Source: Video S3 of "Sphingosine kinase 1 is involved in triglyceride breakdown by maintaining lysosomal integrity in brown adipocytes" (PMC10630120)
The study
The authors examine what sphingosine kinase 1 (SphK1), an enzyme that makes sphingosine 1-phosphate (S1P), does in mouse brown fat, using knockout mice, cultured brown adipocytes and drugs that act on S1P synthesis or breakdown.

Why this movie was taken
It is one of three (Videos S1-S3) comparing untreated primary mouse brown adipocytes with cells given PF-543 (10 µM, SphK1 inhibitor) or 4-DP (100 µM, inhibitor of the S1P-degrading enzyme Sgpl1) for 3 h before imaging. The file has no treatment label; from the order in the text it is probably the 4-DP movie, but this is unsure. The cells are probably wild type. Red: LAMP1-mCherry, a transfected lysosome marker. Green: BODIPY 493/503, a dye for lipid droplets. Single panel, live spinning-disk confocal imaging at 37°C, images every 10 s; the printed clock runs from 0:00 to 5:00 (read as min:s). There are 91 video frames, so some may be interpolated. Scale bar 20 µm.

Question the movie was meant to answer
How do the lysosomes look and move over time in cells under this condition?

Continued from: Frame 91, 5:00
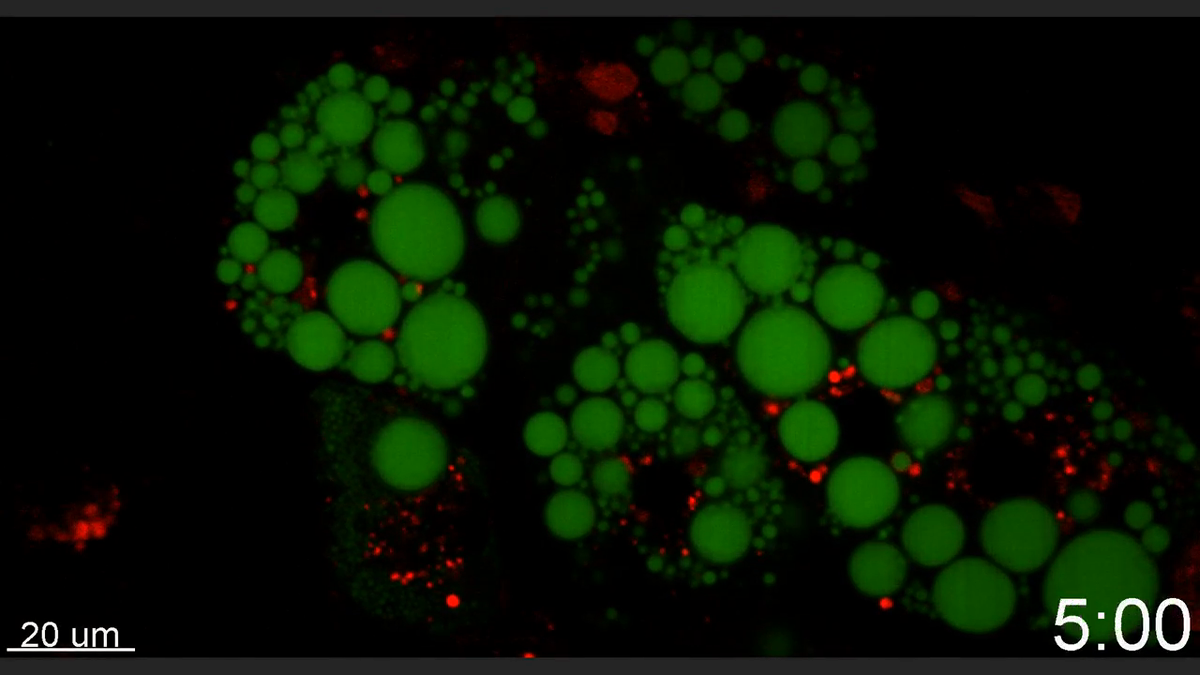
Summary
Brown adipocytes store triacylglycerol in BODIPY-marked droplets and keep LAMP1-marked lysosomes, which degrade endocytic and autophagic cargo, in the cytoplasm between them. At 0:00 the lysosomes were compact spots, many near probable nuclei. Through 5:00 they rearranged locally without spreading across cells, typically shifting about 0.2 µm in 20 seconds. A few small ones ran 1.5–3 µm and stopped: one in the right-hand cell near 0:33–0:40, one in the single-droplet cell from about 2:47, one in the adjoining large-droplet cell from about 2:50, and one along the central cell's nuclear edge near 3:40–4:00. The right-hand cell's perinuclear cluster changed internally but kept its territory. A small lysosome among that cell's outer droplets kept one site from 0:00 to 5:00, out of view only from about 1:53 to 2:03, probably by leaving focus. Motor-driven runs, tethering and crowding probably explain this mixture. Droplet sizes held; BODIPY dimmed across all droplets, more consistent with photobleaching than with lipid loss, and it dims by about half in the two companion movies too.

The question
The movie answers partly. Under this unlabelled condition, lysosomes are mostly discrete, compact spots up to about 2 µm, with some clusters, short streaks and a few patches about 3 µm across. Comparing 0:00, 2:40 and 5:00 shows no obvious swelling, hollow vacuoles or cell-wide redistribution. Most move little; only about 3% of tracked 20-second intervals exceed 1 µm. The imaged runs average about 0.13–0.2 µm/s, slower than the roughly 0.6 µm/s of directed runs in another cell type (PMC3908945), though pauses within a run, motion in depth and the few-second spacing would lower these values. The same tracking gave similarly small movements in Videos S1 and S2, but each is one field without a treatment label, so whether 4-DP, if used, changed lysosomes needs labelled, replicated measurement.

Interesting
First, LAMP1 signal edges a roughly 3 µm droplet from 0:00 to 5:00, and in the left-hand cell a LAMP1 patch against another droplet brightens at about 1:40–1:50 and stays. This could be stable contact, partial wrapping or lipophagy. I am fairly confident of the proximity, but not of digestion, because the edged droplet's size does not change. Fast z-stacks, correlative electron microscopy and lysosomal acid lipase inhibition could separate these.

Second, the single-droplet cell's largest lysosome stays within about a micrometre while some small neighbours move further, yet within four cells tracked here, lysosome brightness and apparent size did not predict mobility. Tethering or position may matter more than size; elsewhere, enlarging lysosomes slowed their random motion but not motor-driven transport (PMC3908945). I am confident of no strong trend here, but saturation and few runs limit the test. Dextran loading with tracking, before and after brief microtubule depolymerisation, would help.

Third, the single-droplet cell's lysosomes are not clearly more mobile than those of droplet-packed cells: the central cell's move at least as much, and the large-droplet cell's slightly less. Droplet load alone therefore probably does not set mobility, though large droplets may confine lysosomes locally. With one cell of each kind this is weak evidence. Mobility could be compared before and after altering lipid load with oleate or a DGAT inhibitor.

